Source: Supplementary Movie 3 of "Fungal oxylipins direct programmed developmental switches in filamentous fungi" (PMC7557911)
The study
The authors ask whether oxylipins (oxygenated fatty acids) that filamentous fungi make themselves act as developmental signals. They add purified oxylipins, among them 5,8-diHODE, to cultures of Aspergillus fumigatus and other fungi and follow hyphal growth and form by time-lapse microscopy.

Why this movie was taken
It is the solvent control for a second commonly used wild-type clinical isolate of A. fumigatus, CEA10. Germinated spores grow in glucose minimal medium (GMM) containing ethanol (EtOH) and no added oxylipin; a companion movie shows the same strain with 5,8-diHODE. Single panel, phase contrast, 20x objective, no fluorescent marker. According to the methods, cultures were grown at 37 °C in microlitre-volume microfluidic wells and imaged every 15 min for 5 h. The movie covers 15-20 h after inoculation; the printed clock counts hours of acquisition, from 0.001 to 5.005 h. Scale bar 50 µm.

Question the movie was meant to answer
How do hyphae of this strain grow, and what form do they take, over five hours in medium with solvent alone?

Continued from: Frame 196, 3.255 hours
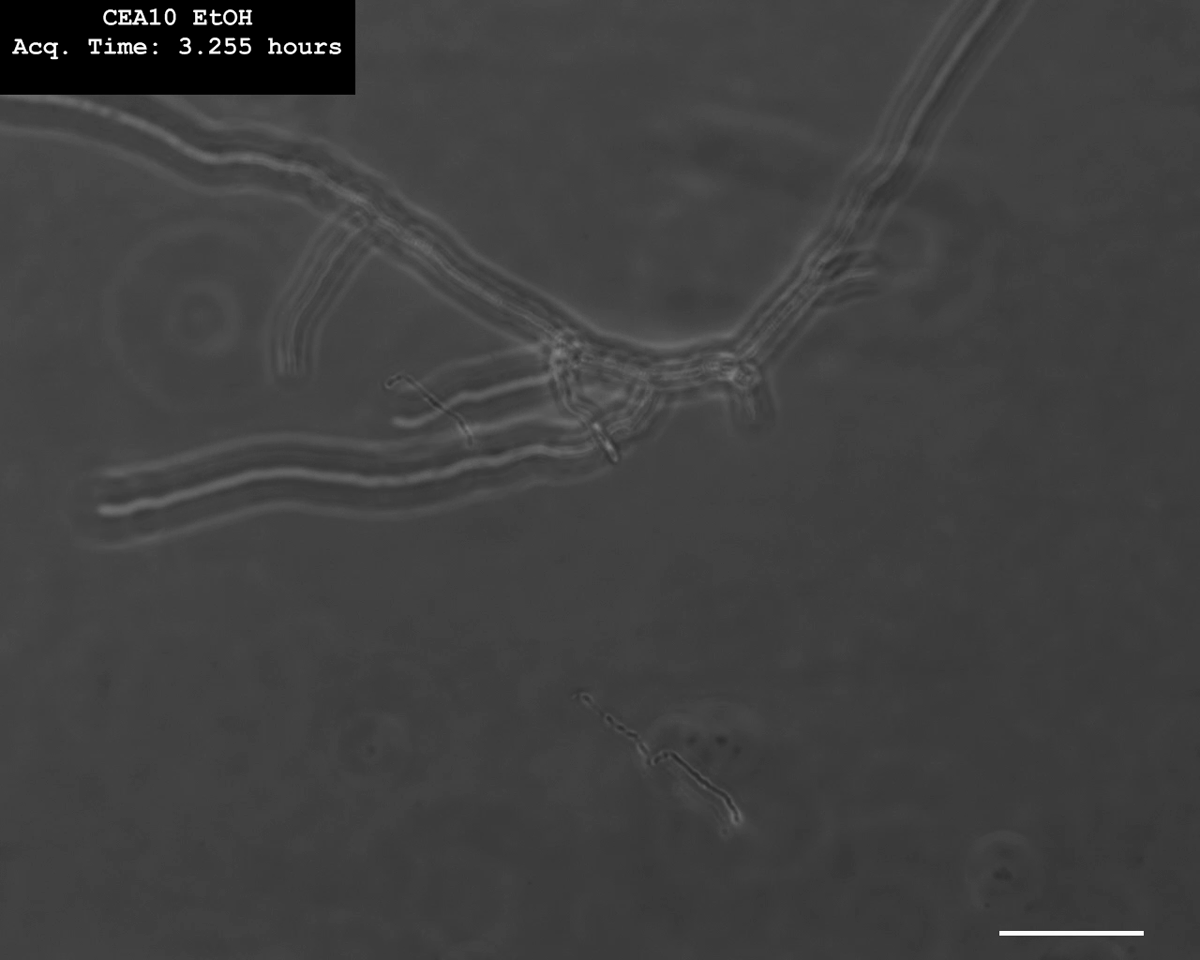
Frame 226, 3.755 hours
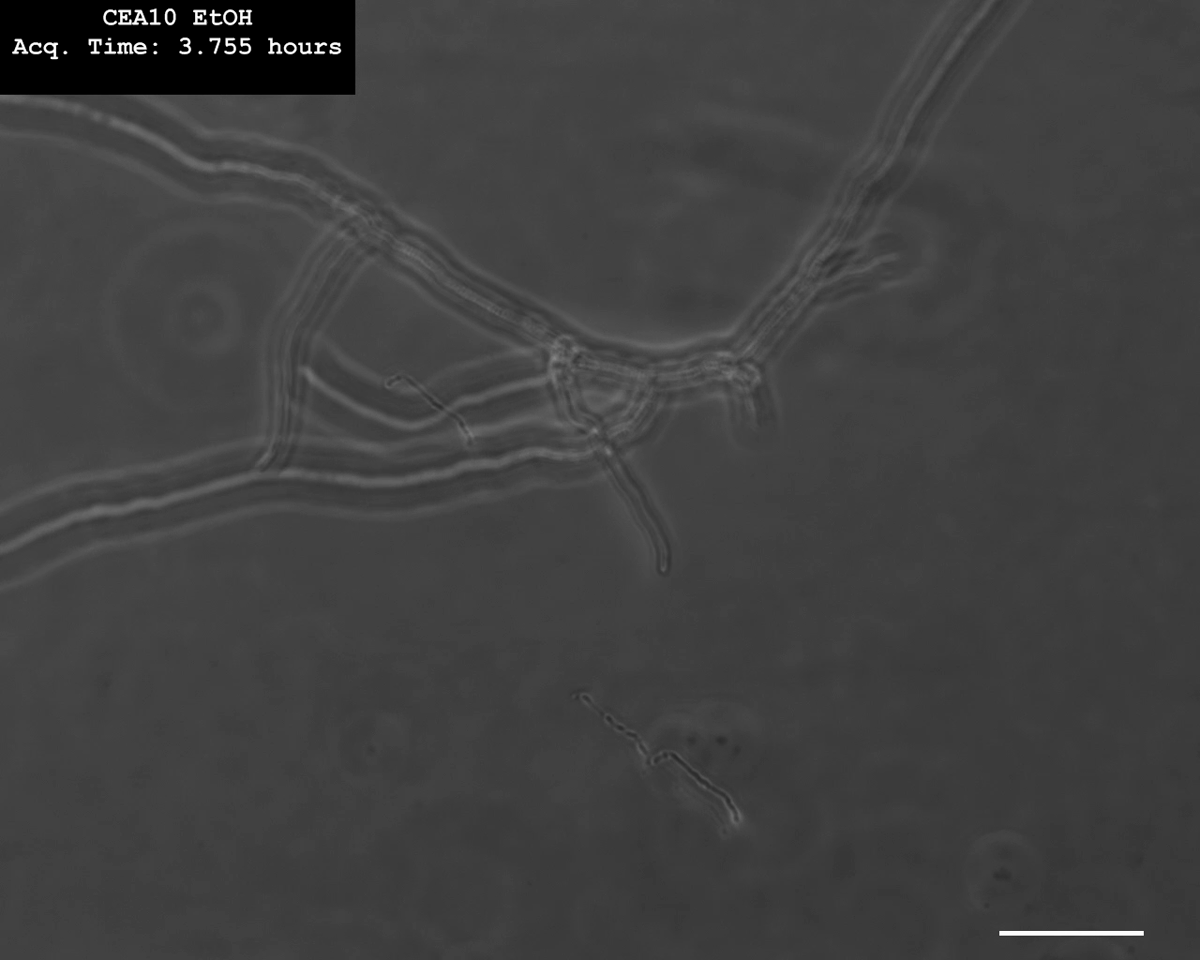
The mycelium's young branches have become leading hyphae, and growth is now spread across several fast apices, with no new branch visible. The finger adds about 42 µm, roughly 1.4 µm per minute, matching the older first branch's pace. Its continued growth beyond that branch supports the earlier reading that it crossed rather than ended in fusion. The proximal and distal branches gain about 37 and 34 µm. The first branch adds at least 38 µm before leaving view, so it is still not visibly paying for its neighbours.

The hyphae also now meet in projection. The distal branch runs almost straight until it reaches the first branch, where its tip hooks sideways and sharpens. The proximal branch curves back toward the distal branch's flank. Contact guidance, steering by local nutrients or fusion are possible, but their differing focus also fits crossing at separate depths. The buds on the short tube and beside the spore still lag, gaining under 10 µm each, although growth in depth could hide some extension.

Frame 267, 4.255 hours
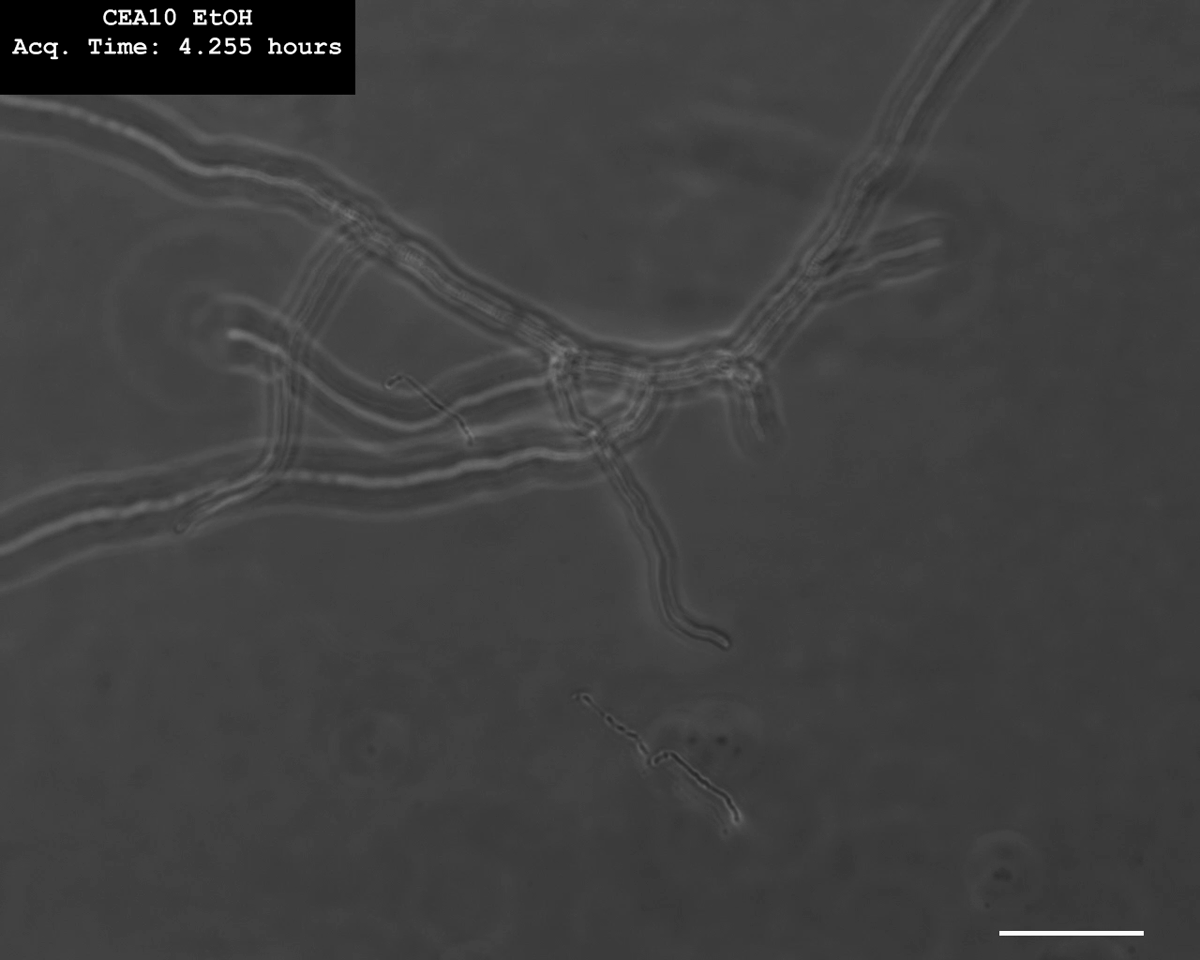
The mycelium is resolving its crossings by growing past them, which weakens fusion as an explanation. The proximal branch adds about 30 µm and passes across the distal branch, probably at another depth. The distal branch adds about 36 µm after its turn. Its sharp tip runs obliquely along the blurred first branch, then emerges on the far side. Turning where the two meet fits contact guidance, but crossing in depth after a chance turn would look similar.

The finger adds about 36 µm, holding near 1.2 µm per minute, and bends sharply in the last 15 minutes with no hypha in view ahead. Tips can therefore turn without visible contact, probably when the apical vesicle supply shifts off axis; a nutrient cue or an unseen surface could also steer it.

The short-tube bud gains about 16 µm, roughly twice its previous pace, so it was delayed rather than stalled. The bud beside the spore still gains under 10 µm. No new branch is visible.

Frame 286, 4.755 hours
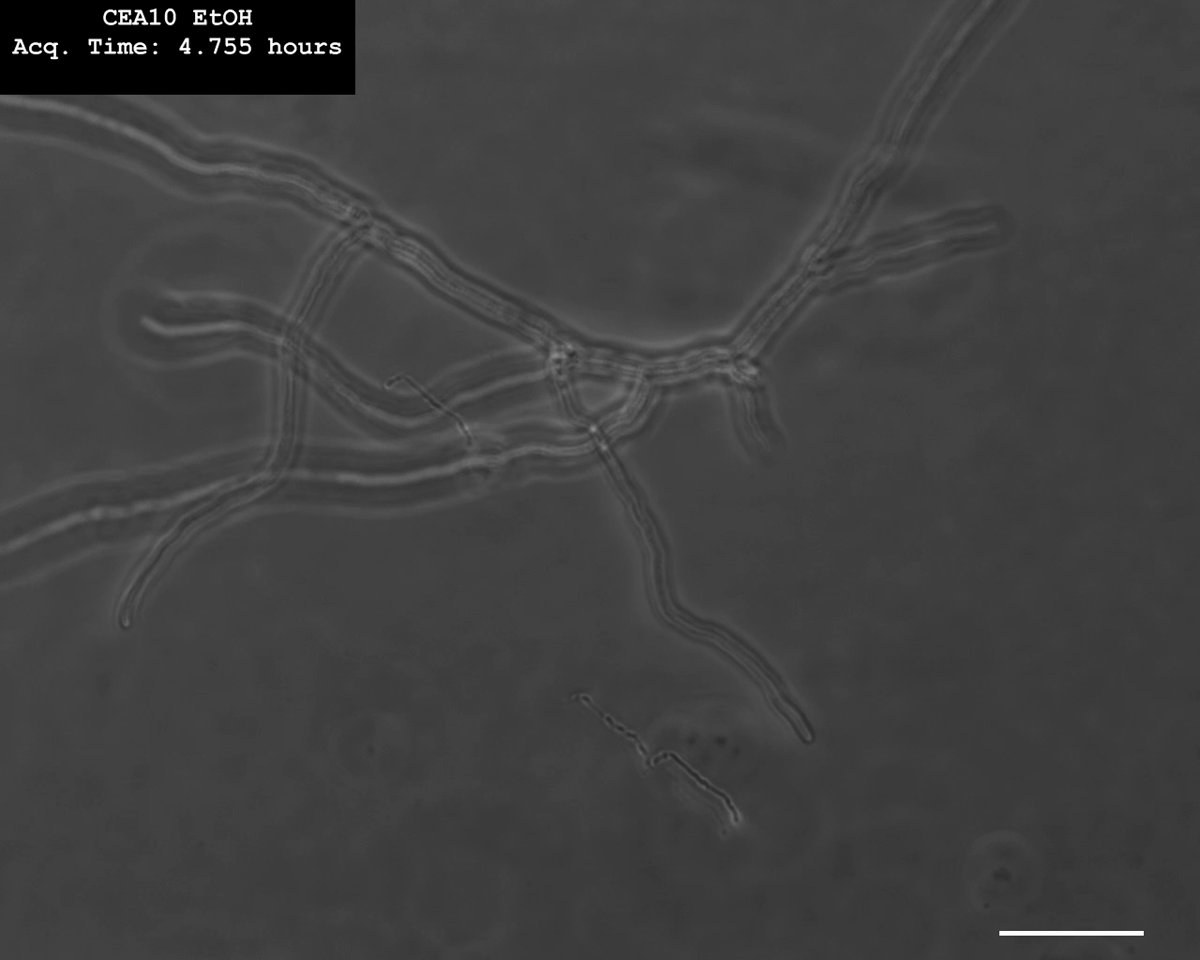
The mycelium keeps its young apices advancing, and its slowest branches show how staggered that recruitment is. The finger adds about 44 µm, roughly 1.5 µm per minute, and curves back toward its earlier heading. Its sharp bend was thus a temporary deviation that cost no speed, as expected if the apical vesicle supply re-centres; the cue remains unknown.

The distal branch gains about 38 µm, leaves the first branch and also swings back toward the heading it had before they met, which further weakens fusion. Neurospora hyphae likewise follow an obstacle they meet at a shallow angle and then recover their direction, with the Spitzenkörper shifting off axis and back [PMC6613077]. A brief deflection along the first branch would fit that, although contact is not resolved here. The proximal branch adds about 30 µm. The short-tube bud gains about 23 µm and continues to accelerate, while the bud beside the spore adds only about 5 µm, perhaps because its local supply is poorer or it is growing in depth.

A small blurred outline appears on the first branch, about 70 µm from its base. This may be a new lateral bud, but a hypha overlapping there or a focus change could produce it too.

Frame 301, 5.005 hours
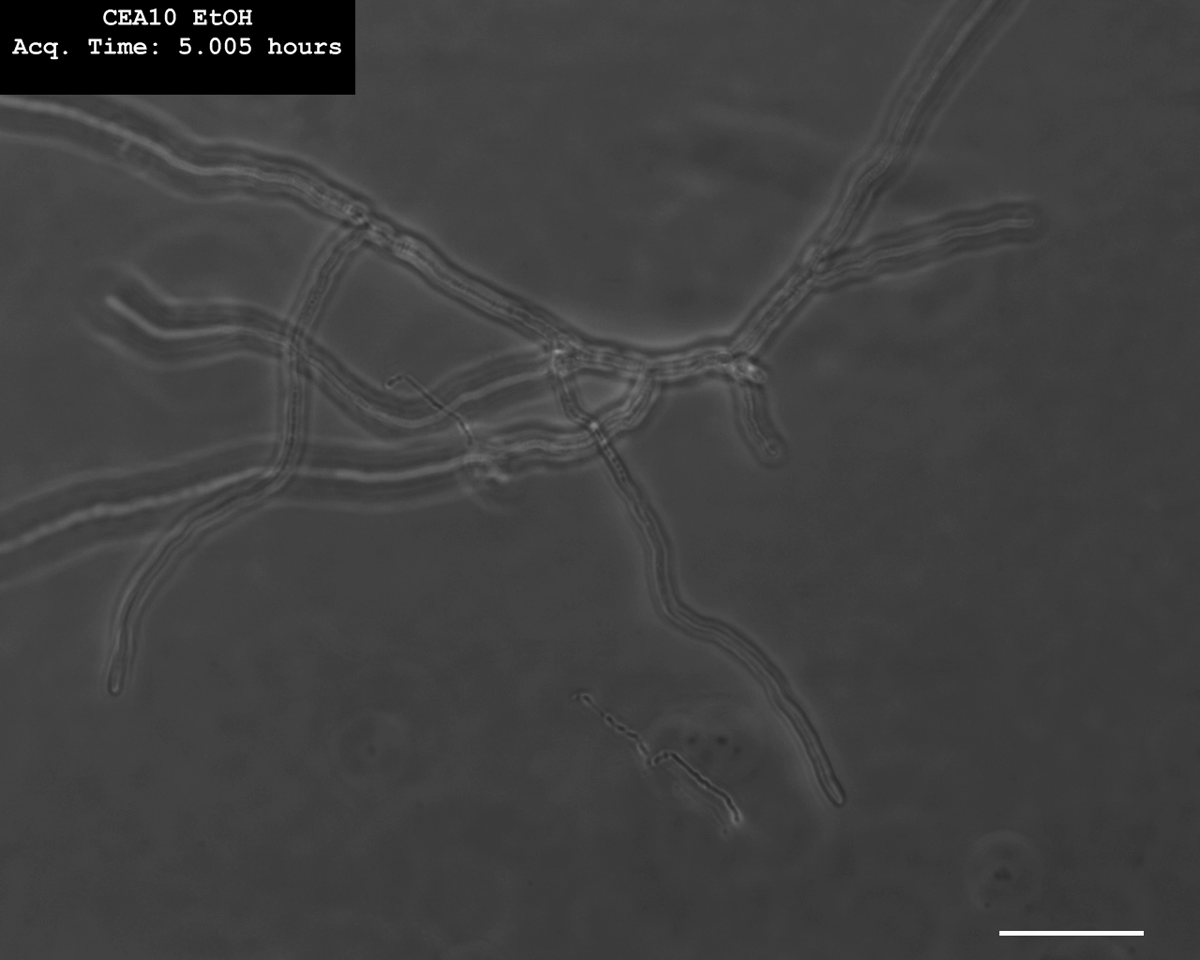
The mycelium ends the movie still extending established tips and apparently recruiting a new one. The doubtful outline on the first branch, about 70 µm from its base, is now a brighter protrusion of roughly 10 µm, making a lateral bud the likelier reading, partly growing in depth. A faint spot on the long hypha, about 85 µm beyond the distal branch, could be another, but one frame cannot show it.

In 15 minutes the finger and distal branch each gain about 24 µm, near 1.6 µm per minute, their fastest yet; both probably now have a well-supplied apex. The proximal branch adds about 15 µm and veers, and the short-tube bud about 12 µm. The bud beside the spore sharpens but barely lengthens.

Over five hours with ethanol alone, this CEA10 mycelium therefore forms long, unswollen hyphae that mostly curve gently but sometimes turn sharply. Its laterals are few and unevenly spaced, from about 10 µm apart to nearly 80 µm, and branching never visibly slows the measurable leading tips. That is one mycelium's baseline for comparison with 5,8-diHODE.

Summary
A fungal mycelium grows at walled, turgor-driven tips that are fed with vesicles from behind, and it multiplies those tips by setting up new polarity sites in older tube. At 0 h this CEA10 germling has two germ tubes and one lateral branch. All three tips slow after the first 15 minutes, to as little as 0.2–0.5 µm per minute, while dark inclusions appear along the older tubes; they then speed up together near 1.25 h. New buds appear on both germ tubes by 1.755 h, along with a protrusion beside the spore, and a further bud shows as a bright spot by 2.005 h; five young laterals are clear by 2.755 h. They start slowly, near 0.5 µm per minute. Three of them, all on the long hypha, exceed 1 µm per minute by about 3.75 h and reach roughly 180–200 µm by 5.005 h. Hyphae cross from about 3.25 h and grow on, so fusion is unlikely at those crossings. After a gap of more than two and a half hours, another bud probably forms on the first branch at 4.755–5.005 h. Local vesicle supply probably sets each tip's pace, but vesicles are not visible here.

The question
In solvent alone, this mycelium forms long, unswollen hyphae that mostly curve gently, with a few sharp turns, and laterals spaced unevenly from about 10 to nearly 80 µm. Established tips reach 1–1.6 µm per minute, and the measurable ones do not visibly slow when branches appear. The frames at 0.001, 1.755 and 2.755 h show elongation and branch emergence; those at 4.255 and 5.005 h show the laterals becoming long hyphae. The movie answers the question partly. Form is clear for one mycelium, but the leading tips leave view from 1.755 h onward, growth in depth hides some length, and strain variability is unknown. It cannot show that ethanol has no effect, because there is no ethanol-free culture, nor what 5,8-diHODE does.

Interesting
First, the first branch and all five young laterals leave from the outer, convex side of the V-shaped mycelium. Curvature, wall stress or an external gradient could bias branch sites. Confidence is high for the projected pattern, low for any rule: the mycelia in the companion movies of Af293 with ethanol and CEA10 with 5,8-diHODE branch on both sides. Score many germlings, and grow hyphae in curved channels with and without nutrient gradients.

Second, the first signs of all five buds appear on different hyphae between 1.505 and 2.005 h, soon after the tips speed up, followed by no visible new bud for more than two and a half hours. A shared cue could time branching. Nuclei in A. fumigatus are reported to divide synchronously about every 45 minutes, with septa usually following [PMC7345704], but the long gap does not match so short a cycle; chance is possible, and branches beyond view would be missed. Confidence is moderate in the timing, low in the cause. Image labelled nuclei and septa at steady temperature.

Third, laterals of similar age diverge: the one beside the spore reaches only about 30 µm, against about 190 µm for the finger. Older compartments may supply fewer vesicles; in Trichoderma reesei, damaging cells behind the tip cell slows or stops its extension [PMC12069525]. A branch arising at the spore in the companion 5,8-diHODE movie did become long, so position at the spore need not limit growth. Confidence is moderate, since depth hides length. Combine three-dimensional imaging with labelled vesicles.

